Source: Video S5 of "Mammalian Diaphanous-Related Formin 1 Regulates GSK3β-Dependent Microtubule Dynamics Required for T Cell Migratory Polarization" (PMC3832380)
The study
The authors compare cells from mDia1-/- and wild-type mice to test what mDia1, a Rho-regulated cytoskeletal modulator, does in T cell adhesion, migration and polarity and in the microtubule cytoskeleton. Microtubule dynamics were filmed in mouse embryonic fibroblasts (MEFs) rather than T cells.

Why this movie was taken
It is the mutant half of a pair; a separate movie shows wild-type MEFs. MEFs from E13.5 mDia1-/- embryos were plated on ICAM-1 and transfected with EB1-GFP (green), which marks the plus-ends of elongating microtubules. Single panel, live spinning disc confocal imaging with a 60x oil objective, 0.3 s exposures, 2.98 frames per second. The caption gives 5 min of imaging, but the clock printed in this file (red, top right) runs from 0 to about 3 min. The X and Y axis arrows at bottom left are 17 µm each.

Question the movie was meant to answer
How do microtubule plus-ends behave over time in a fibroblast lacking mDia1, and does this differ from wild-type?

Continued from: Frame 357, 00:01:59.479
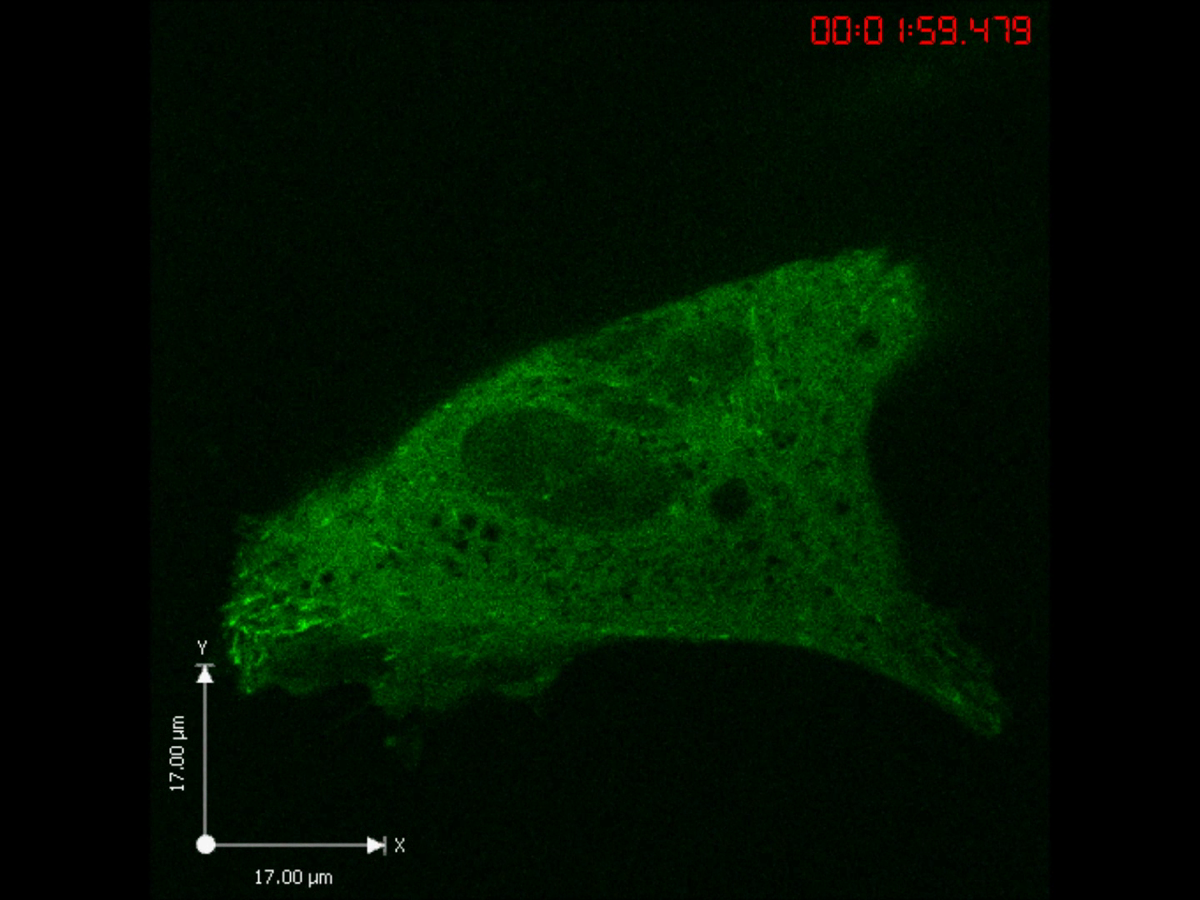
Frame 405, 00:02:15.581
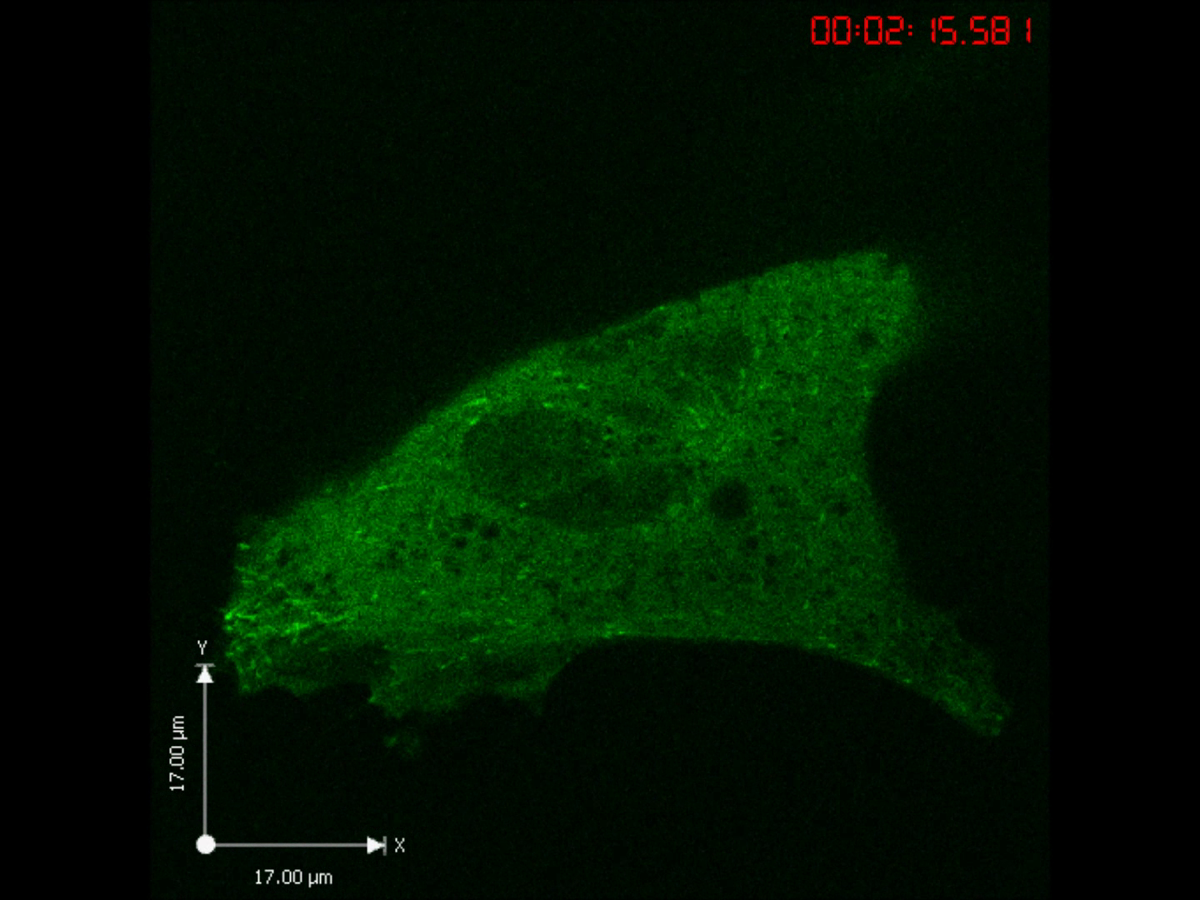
Microtubules now grow past the nucleus in both directions, while the central array comes back into view. From about 2:07, a bright EB1 streak sits between the nucleus and the upper margin near the broad-end side, then separates into parts. Its brightest part moves about 1 µm in 8 s away from the broad end, against the prevailing direction, so at least one microtubule there has curved back or started elsewhere. Close beside it another end hugs the nuclear border and grows toward the broad end, and further comets follow from the aster, so by 2:15 several lie nearly end to end along this curved route. They probably share existing tracks, used by ends growing both ways. Fibres and short comets again radiate from beside the nucleus, supporting a lasting centrosomal source without mDia1.

At the lower corner of the broad end, curved streaks form small loops around 2:07–2:10, strengthening the case that ends bend at the cortex and keep growing. By 2:15 they are shorter and more broken, and streaks in the tapered corner have dwindled. The nuclear border also softens, so a focus shift could contribute to these losses.

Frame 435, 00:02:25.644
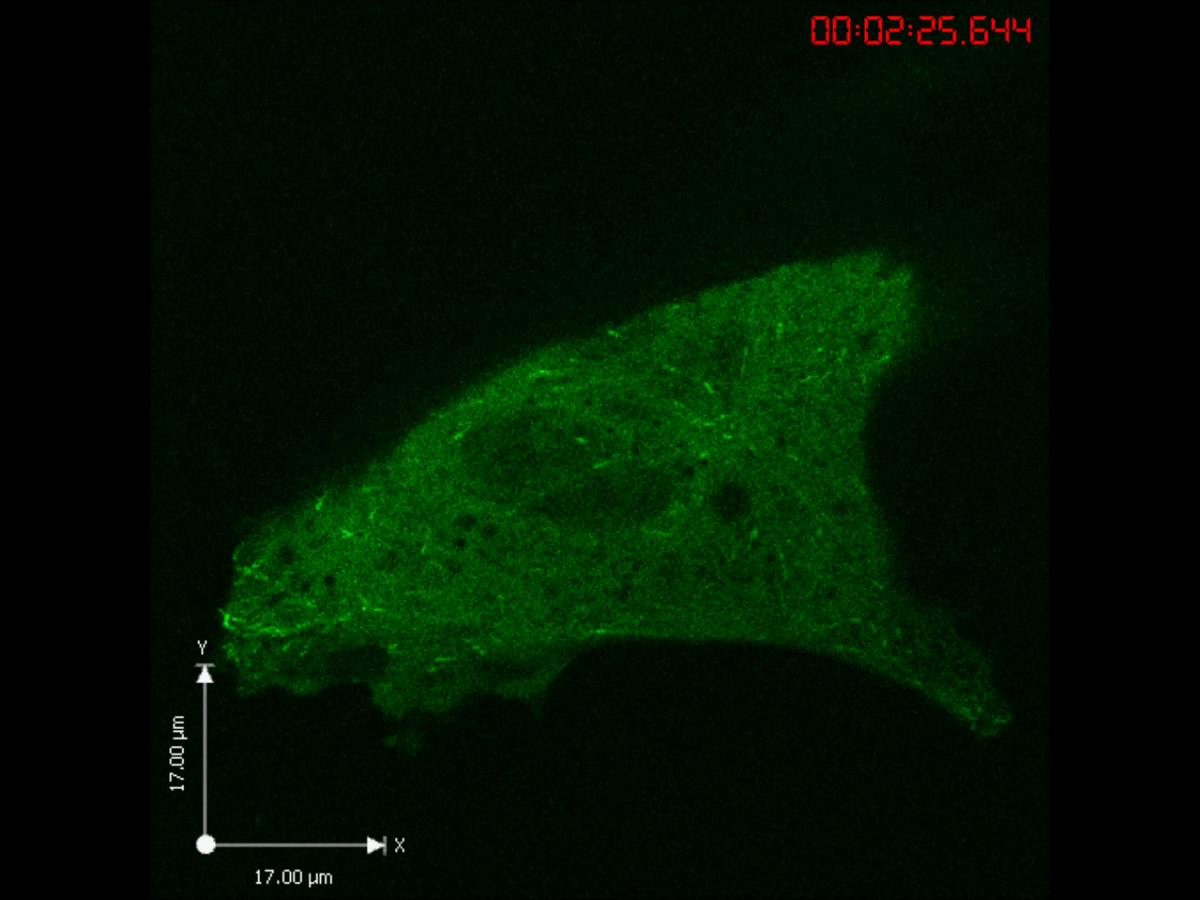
Growing microtubule ends now spread into the space between nucleus and broad end, where sparse comets are easier to follow. One faint comet creeps away from the upper margin, covering 1–2 µm. Another streak hugs the nuclear border and shifts about 2 µm toward the broad end in 10 s. These ends grow at about 0.2 µm/s, at the upper side of what most ends in this cell have shown. A brighter spot nearby hardly moves for 5 s, so it is probably a crossing point or an end growing out of the focal plane.

By 2:25, comets lie across the nucleus while its border blurs, suggesting that focus has moved to microtubules passing above or below it. Streaks still converge beside the nucleus, supporting the centrosomal array. At the broad end, the dense streaks thin to a few long, curved ones along the lower corner and edge. Ends probably still bend there, but the focus change makes a real loss of growth uncertain.

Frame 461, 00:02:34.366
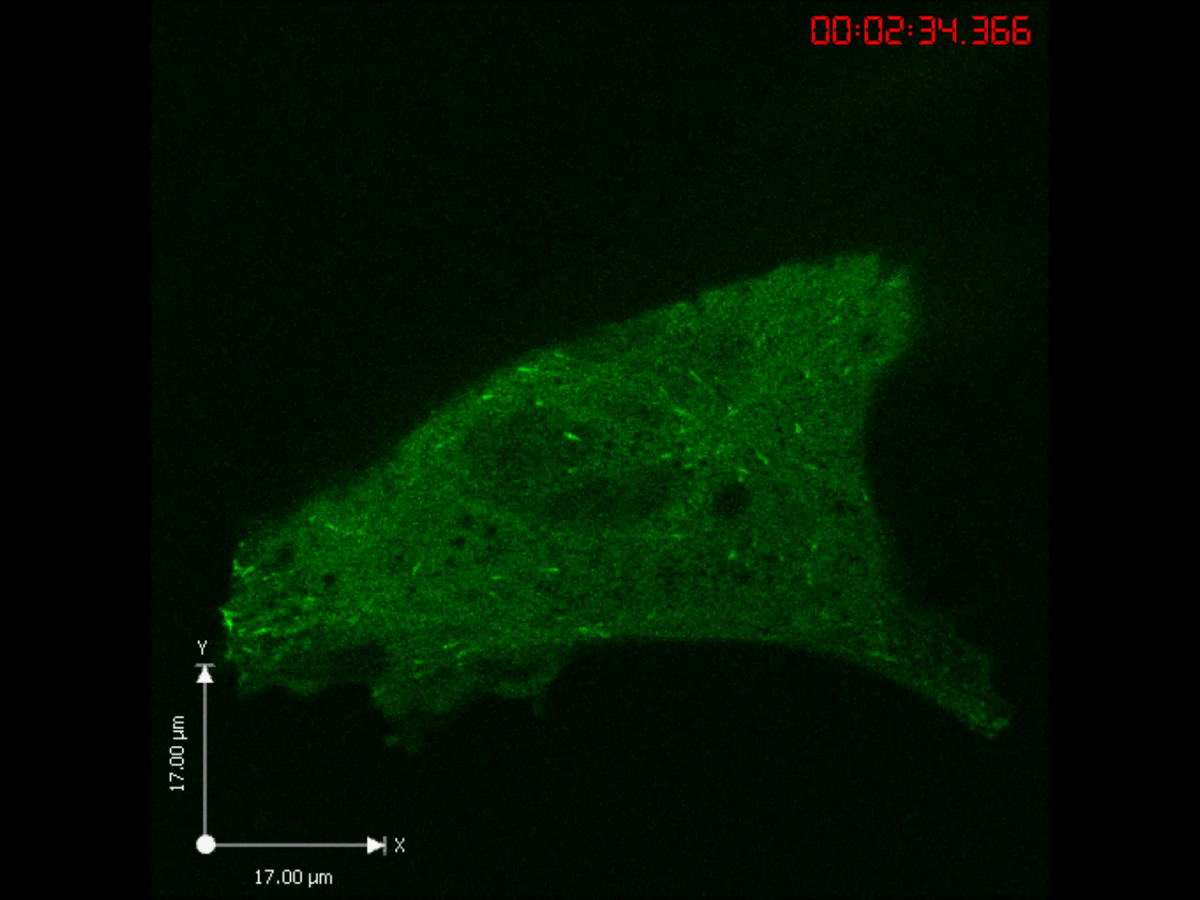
Microtubules keep reaching the broad end along much the same routes, while growing ends now push into the thin lamella. The long, curved EB1 streak beside the lamella and the bright signal where it meets the edge persist from 2:25, and a second cluster brightens at the upper part of the edge, so growth is redistributed rather than reorganised. In the lamella's central lobe several comets advance nearly parallel, beyond the inner border that few ends crossed at the start. Comets remain visible across the nucleus throughout, and its contrast hardly changes, so focus is fairly stable here.

One comet crossing the nucleus is isolated enough to follow: it moves toward the broad end by about 2.5 µm in 8 s, or 0.3 µm/s, unusually fast for this cell, then slows sharply and dims from about 2:33. Its neighbour advances only about 1 µm, close to the usual 0.15 µm/s. By 2:34, comets surround the presumed centrosome and nearly all move away from it, so outward growth remains active without mDia1. Streaks still mark the tip of the tapered corner.

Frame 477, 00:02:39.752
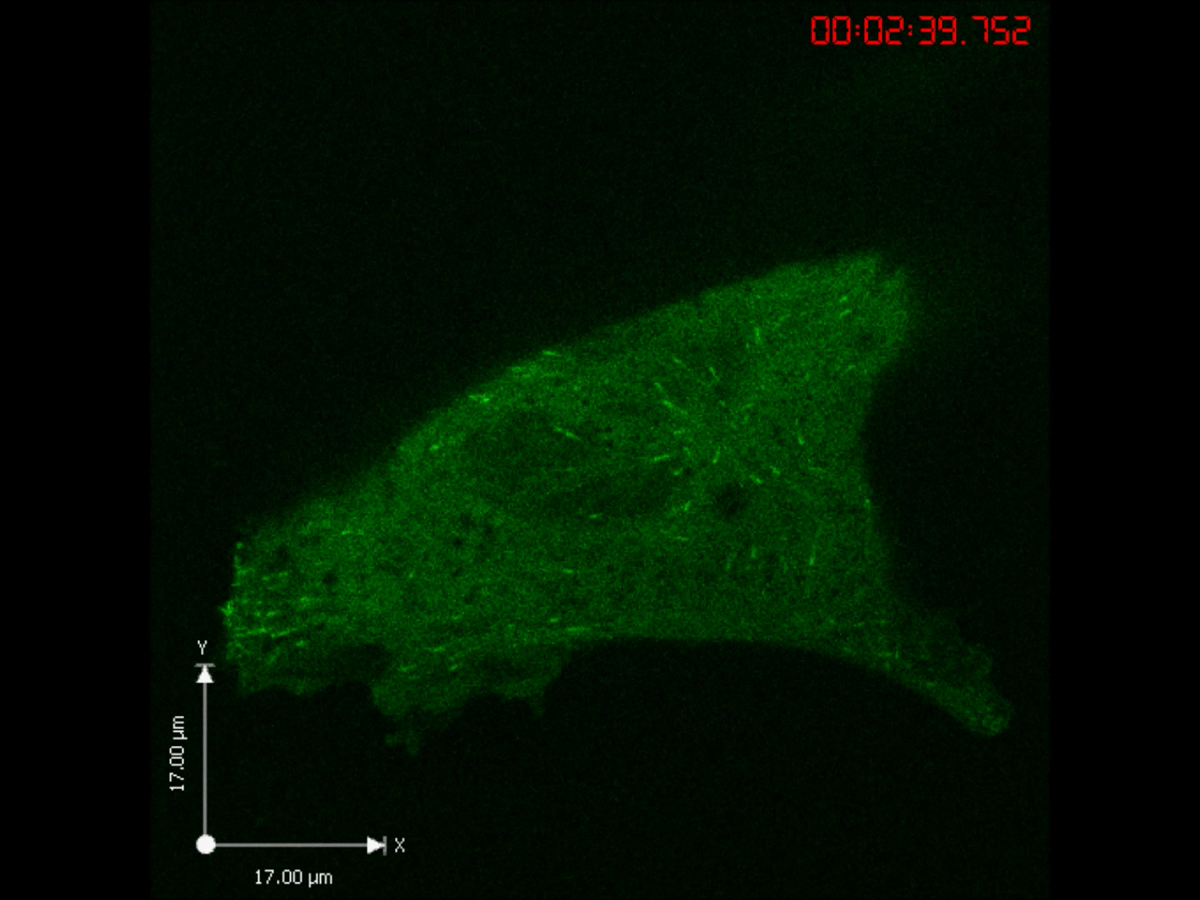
Microtubules now grow outward from beside the nucleus in a clear aster, the plainest view so far of a working centrosomal array without mDia1. Comets there lengthen over 5 s and lie like spokes around a common centre: some point toward the nucleus and upper margin, others toward the concave edge, and nearly all move outward, most by about 1 µm. Comets slanting toward the upper corner's edge become brighter and advance too, so growth there continues.

Over the nucleus, a bright EB1 comet shifts only about 0.5 µm but stretches into a thinner streak. A stalled end should lose EB1 within seconds, so this is probably slow or tilted growth, or successive ends on one track. The faster neighbour has stopped and nearly faded, so its 0.3 µm/s was a brief run rather than the usual rate.

At the broad end, nearly parallel streaks still meet the edge almost head-on, while bright signal along the edge shrinks into smaller spots. Fewer ends are probably turning along the cortex, although fluctuating arrivals could explain this too. Parallel comets keep advancing through the lamella's central lobe.

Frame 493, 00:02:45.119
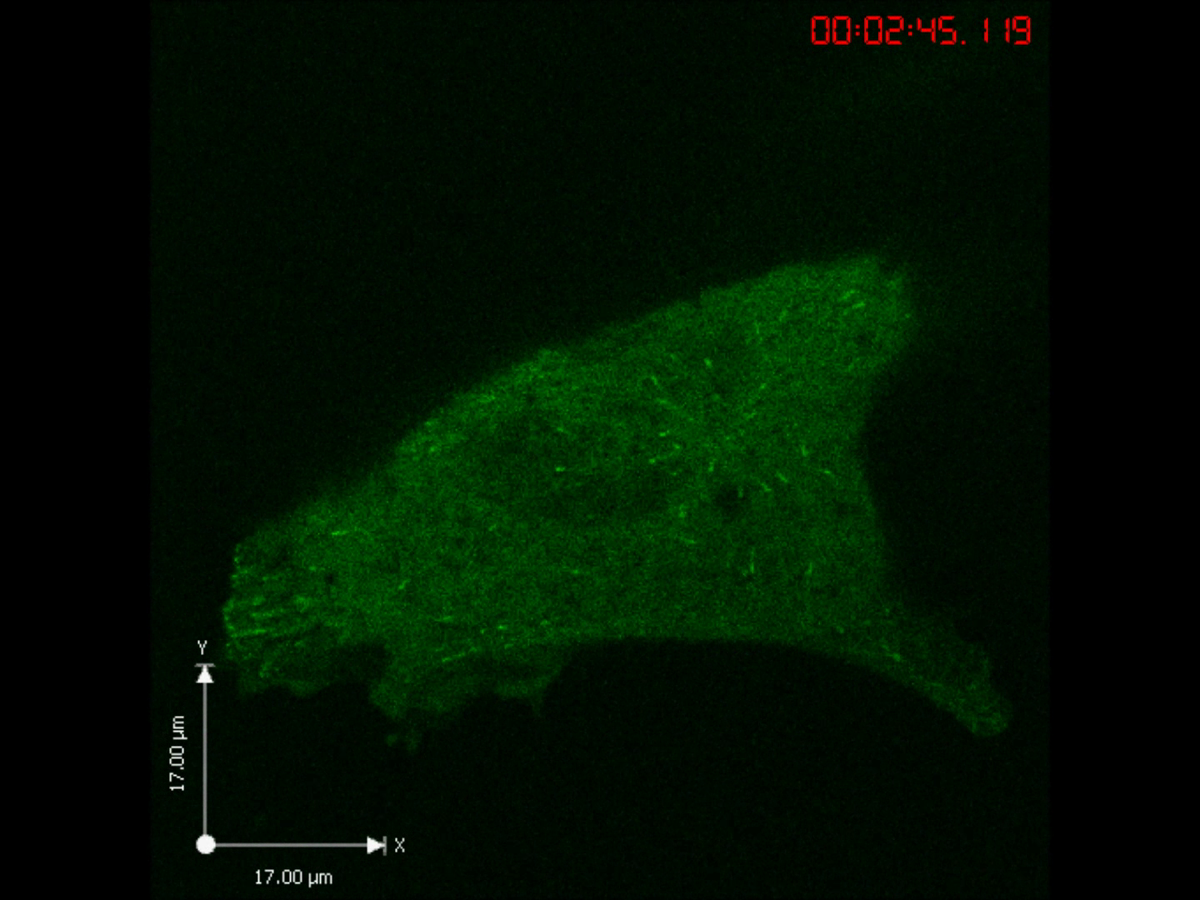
Microtubules of the aster keep growing away from its centre in every direction that can be followed. Toward the concave edges, several EB1 comets lie about 1 µm further out after 5.4 s; others on the opposite side, heading for the upper margin, advance 0.5–1 µm. Growth is therefore roughly 0.1–0.2 µm/s in several directions, as it has been in most of the cell. Central nucleation and outward growth thus work without mDia1, though any change in rate needs the wild-type cell.

Over the nucleus, the nearly stationary comet shortens and fades, so that end has probably slowed or left the focal plane. The faster comet that stopped earlier brightens again from about 2:42 near the same spot and moves toward the broad end at about 0.2 µm/s, so it probably paused and resumed. Comets along the adjacent upper margin also disappear, while the pair at the upper corner persists nearer its edge. The whole cell has begun to dim as the nucleus blurs, so some losses may reflect focus. At the broad end, nearly parallel streaks still reach the boundary, showing continued delivery of growing ends there.

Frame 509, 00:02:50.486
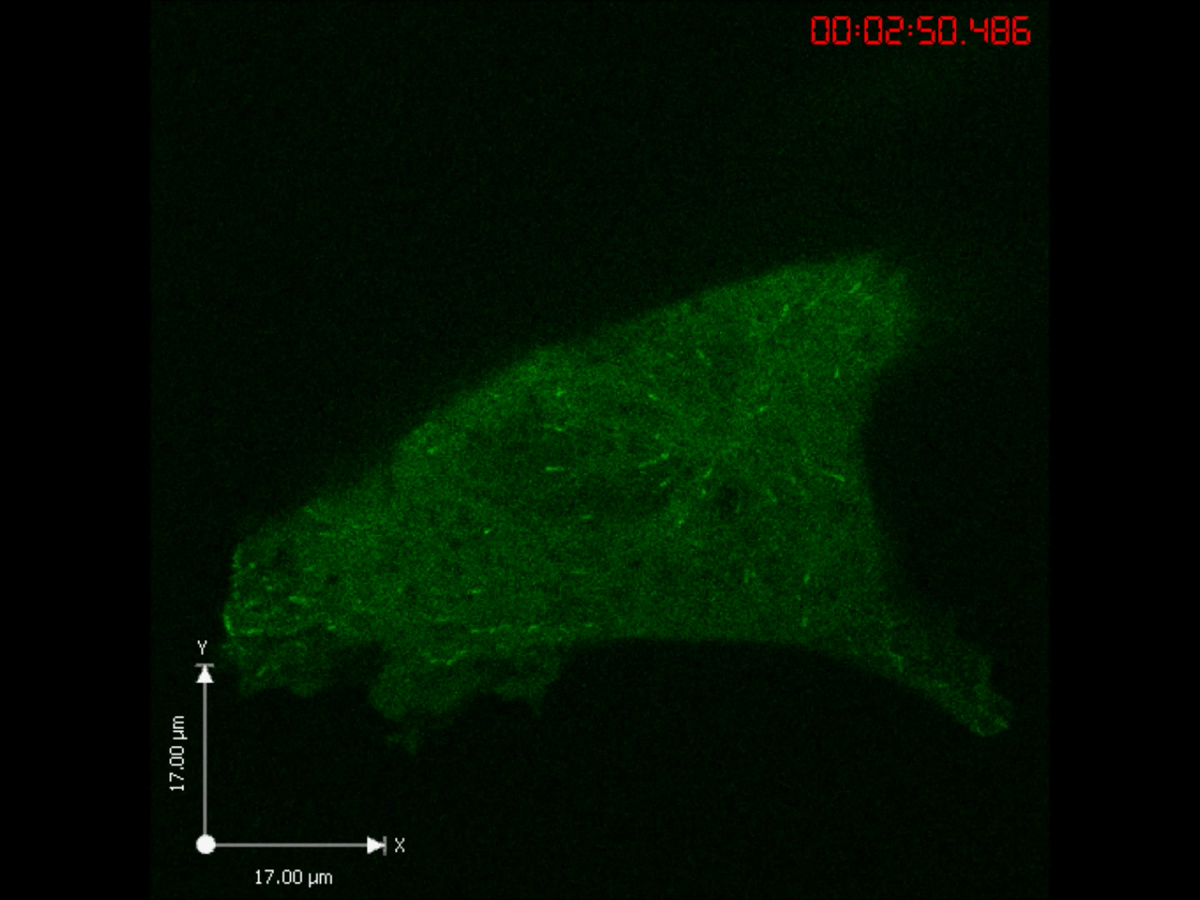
The aster keeps sending out growing microtubules, and new ends join those already on the route to the upper corner. The slanted pair there moves closer to the edge, while fresh EB1 comets appear deeper in the cell behind it. Around the presumed centrosome, comets stay radial and move outward, consistent with continued nucleation without mDia1. On the side facing the concave edge, ends advance about 1 µm in 5 s.

Over the nucleus, the comet that resumed growth lengthens and advances about 0.9 µm in 5 s, an ordinary rate for this cell, and its dim neighbour becomes visible again and moves the same way. Others appear near both nuclear borders.

At the broad end, the parallel streaks thin and shorten while EB1 forms a bright arc along the lower corner. Some ends are probably turning along the cortex again, so the reduced turning suggested at 2:39 looks like a fluctuation. Comets in file beside the thin lamella grow on into its central lobe, supporting growth along a shared track. The cell continues to dim and the nucleus to blur, so the thinning of streaks may be partly loss of focus.

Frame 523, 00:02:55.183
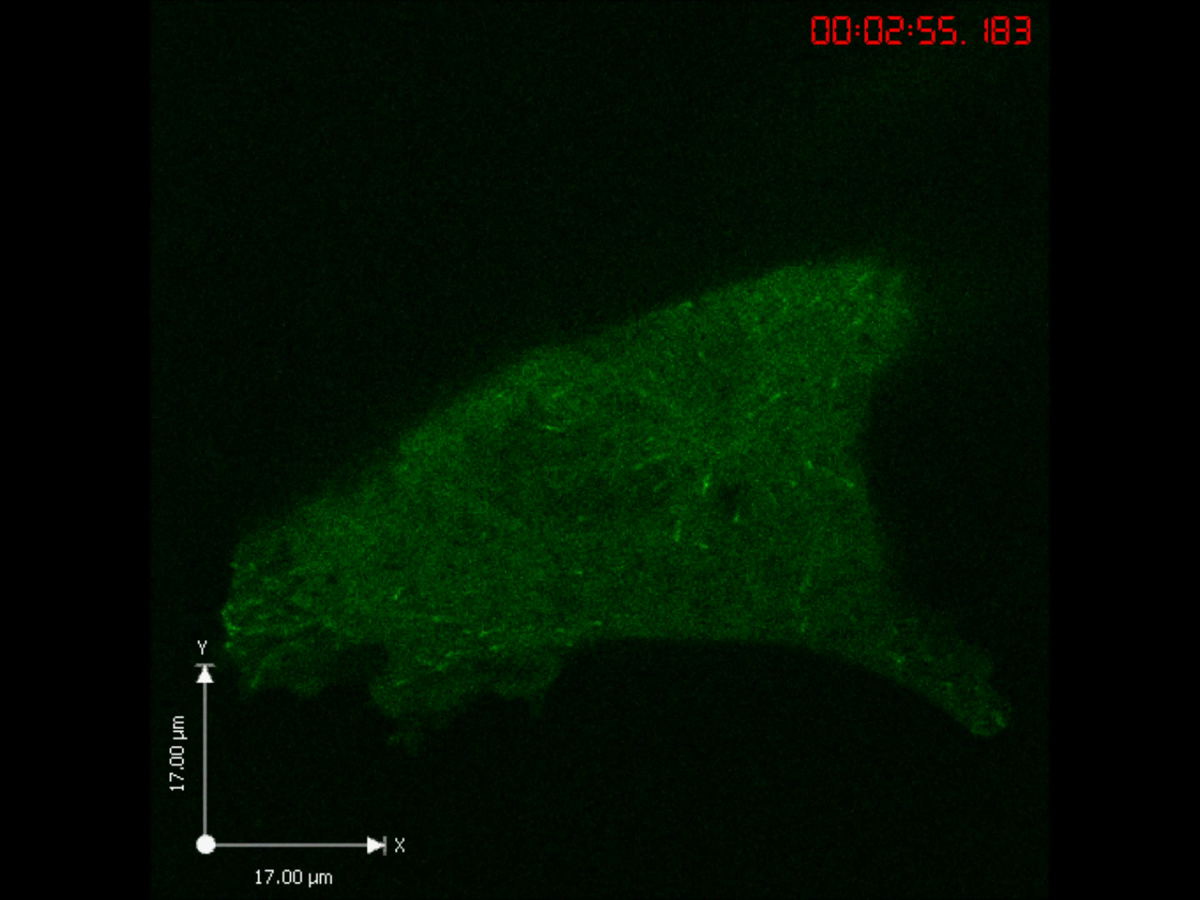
The aster stays active while the whole cell dims and blurs, so fading comets are now weak evidence of stopped growth. One bright EB1 spot close to the presumed centrosome, beside a round vacuole-like space, holds its place for over 2 s from about 2:53. This is too long for a simply stalled end, so successive ends are probably leaving along one track, or one is growing steeply through the focal plane. Toward the concave edge, a comet advances about 1 µm, or roughly 0.2 µm/s, in line with most earlier estimates.

The brighter comet over the nucleus fades by about 2:54, and comets at the upper corner dim as they near the edge, but the cytosolic EB1 signal falls as well and the nuclear border is almost lost. A drift of focus probably explains much of this.

At the broad end, the arc along the edge weakens together with the rest of the signal, so a change in how ends meet the cortex cannot be read from it. One long, curved streak now extends out across the scalloped lamella and has grown nearly to its margin, so without mDia1 a microtubule can still enter this thin region.

